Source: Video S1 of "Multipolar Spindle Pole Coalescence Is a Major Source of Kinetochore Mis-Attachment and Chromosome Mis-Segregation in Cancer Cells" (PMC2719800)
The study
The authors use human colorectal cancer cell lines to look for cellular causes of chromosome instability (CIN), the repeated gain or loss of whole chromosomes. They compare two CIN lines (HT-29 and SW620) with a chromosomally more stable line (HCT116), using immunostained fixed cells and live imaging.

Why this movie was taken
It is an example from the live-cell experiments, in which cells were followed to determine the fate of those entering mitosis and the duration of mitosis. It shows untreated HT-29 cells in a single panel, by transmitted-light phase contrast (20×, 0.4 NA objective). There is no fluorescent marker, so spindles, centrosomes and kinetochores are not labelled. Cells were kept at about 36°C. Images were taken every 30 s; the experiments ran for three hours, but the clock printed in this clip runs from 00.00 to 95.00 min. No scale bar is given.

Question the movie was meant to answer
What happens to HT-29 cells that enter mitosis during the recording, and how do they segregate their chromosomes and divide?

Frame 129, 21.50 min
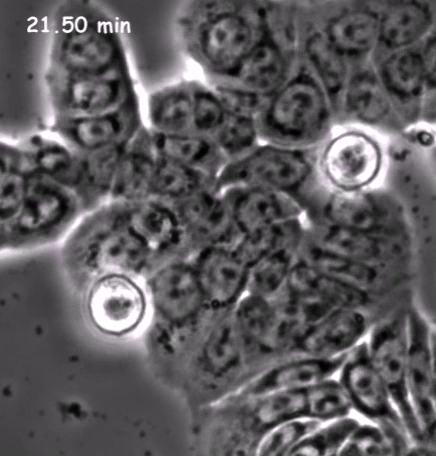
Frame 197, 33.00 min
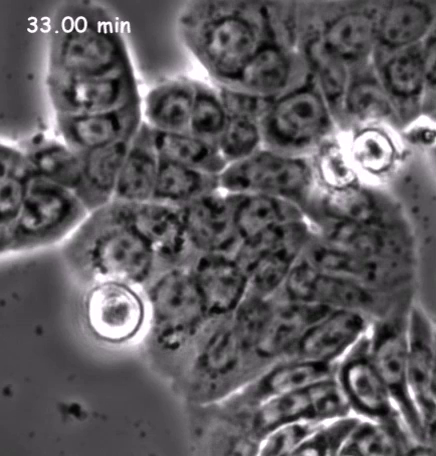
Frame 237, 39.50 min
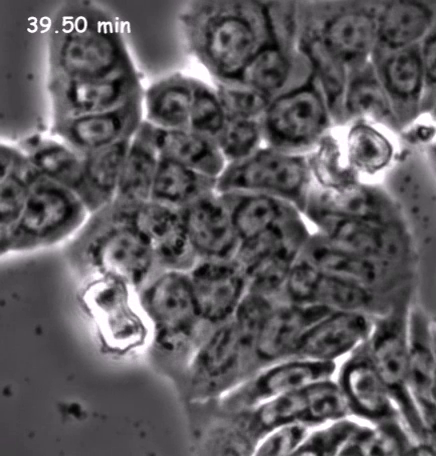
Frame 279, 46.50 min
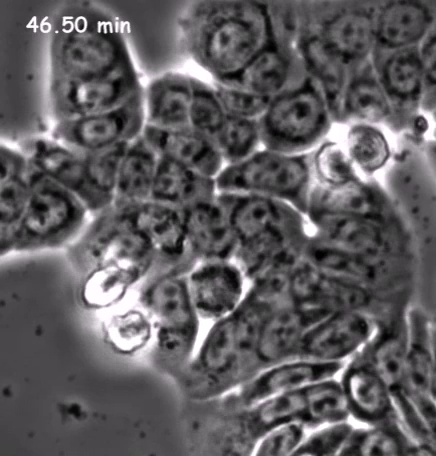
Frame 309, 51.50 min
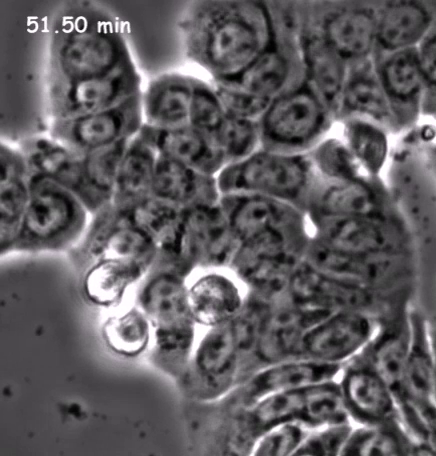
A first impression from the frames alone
Discrete pale bodies left between the separating masses in two of three divisions. Seen: in the second cell at about 38-39 min, and trailing the outer mass in the first from about 30 min, there are discrete bodies paler than the main masses. Established: lagging anaphase chromatids, often from merotelic attachment, are common in CIN lines and need not delay anaphase. Inference: these bodies are candidate lagging chromatin in outwardly bipolar divisions. Organelles or midzone material could look the same in unlabelled phase contrast.

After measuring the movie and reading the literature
One grey body lags between separating chromosomes
In one of three dividing colon-cancer cells a small grey body clearly stays for about three and a half minutes between the two separating chromosome masses, and a second cell shows fainter ones, but this unlabelled movie cannot show whether they contain chromosomes.

First, what cannot be tested: the movie has no DNA or kinetochore label, and the paper has no second movie and no HCT116 control movie. Whether any body is a chromosome, and whether it is merotelic, is therefore untested. I keep one count: a persistent grey body between the separating masses in 1 of 3 divisions.

That body is in the first cell. The file repeats each 30 s image about three times, so I used its 191 distinct images. From 30.0 to 33.5 min, in eight images, the body lies 14-19 pixels from the outer mass while the two masses are 33-40 pixels apart. It goes with the outer daughter and fades near the furrow. An automatic tracker follows it for 12 images, including a start before clear separation and an end that is probably cell edge. In the same central region before anaphase the longest run is 4 images. In a wider region it is 10, so the contrast is not decisive.

The second cell is weaker. Two spots are visible at 38-39.5 min, but the clearer lasts three images and the other lies by fringe-like lines. Six runs at least that long occur in the same cell before anaphase. Its interzone is grey throughout and both daughters inherit grey material. The third cell's interzone is 55-67% clipped white, so it is not a negative, and it carries spots lasting up to 22 images before anaphase. Spot density is no higher in anaphase in cell 1 (3.00 against 2.74) and lower in cell 2 (2.56 against 5.03).

For cell 1, late chromatin is the leading reading at about 40%, ahead of an out-of-focus plate edge (30%) and interzone material (28%). In its favour, the spindle is reported to exclude endomembranes, and lagging chromosomes have been followed by phase contrast, though in PtK1 cells with a 60x/1.4 NA lens. Against it are the 0.4 NA lens, the clipped contrast, and the failure to trace any body into a micronucleus. For cell 2 I put chromatin at about 20%.

The biology is already in the source paper: about 10% of fixed HT-29 bipolar anaphases have lagging chromosomes, with merotelic examples. Its live movies were scored only for polarity, cytokinesis and timing, and the legend says only that all three cells are bipolar. I viewed every figure. Transient lagging is also known from live kinetochore tracking. What is left is one ambiguous unlabelled candidate, so I score it low.

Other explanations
Percentages for cell 1.
1. Out-of-focus part or edge of the main chromosome mass, or diffraction fringe: about 30%. For: the plate is irregular before anaphase, the body is bridged to the outer mass, and the track starts before the masses separate. Against: it keeps 14-19 px from that mass for 8 images.
2. Interzone material, vesicles or organelles: about 28% (the leading reading for cell 2, about 50%). For: in cell 2 the whole interzone is grey, both daughters inherit it, and the spots are no more persistent than metaphase texture. Against in cell 1: compact, persistent, one-sided.
3. Compression or noise: about 2%; it persists across distinct images.
Merotelic attachment cannot be tested; it is likely only if the body is chromatin (established knowledge).

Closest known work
Nearest: PMC2719800 (opened, source): lagging chromosomes in bipolar HT-29 anaphase, labelled and fixed; differs in not scoring them in the live movies. PMC6505630 (passages opened): lagging chromosomes and their micronuclei followed by phase contrast in PtK1 at 60x/1.4 NA, plus photoactivatable H2B; differs in cell type and resolution. PMC8629432 (passages opened): labelled kinetochores in diploid cells; 18% of DMSO control cells have at least one lazy kinetochore, most corrected. PMC10336565 (passages opened): spindle region excludes endomembranes. PMC2408436 (abstract only): merotelic lagging as a CIN source. Left as new: only the presence of one unlabelled candidate in this video.

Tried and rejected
Repeated frames as the source of persistence: rejected with 191 distinct images. Focus step or splice: none seen. Spot density as proof: failed, anaphase is not richer. Spot persistence as proof: passed for cell 1 in the central region (12 vs 4 images) but not in a wider region (10), and failed for cell 2 (3 images). Cell 3 as a negative control: rejected, saturated. Micronucleus: none traceable, to the end for cell 1 and to frame 420 for cell 2; a dark spot in cell 1's outer daughter at 48-50 min is one of several nuclear granules. Size in micrometres not calculated because no scale is given. "Two of three" as a frequency: dropped.

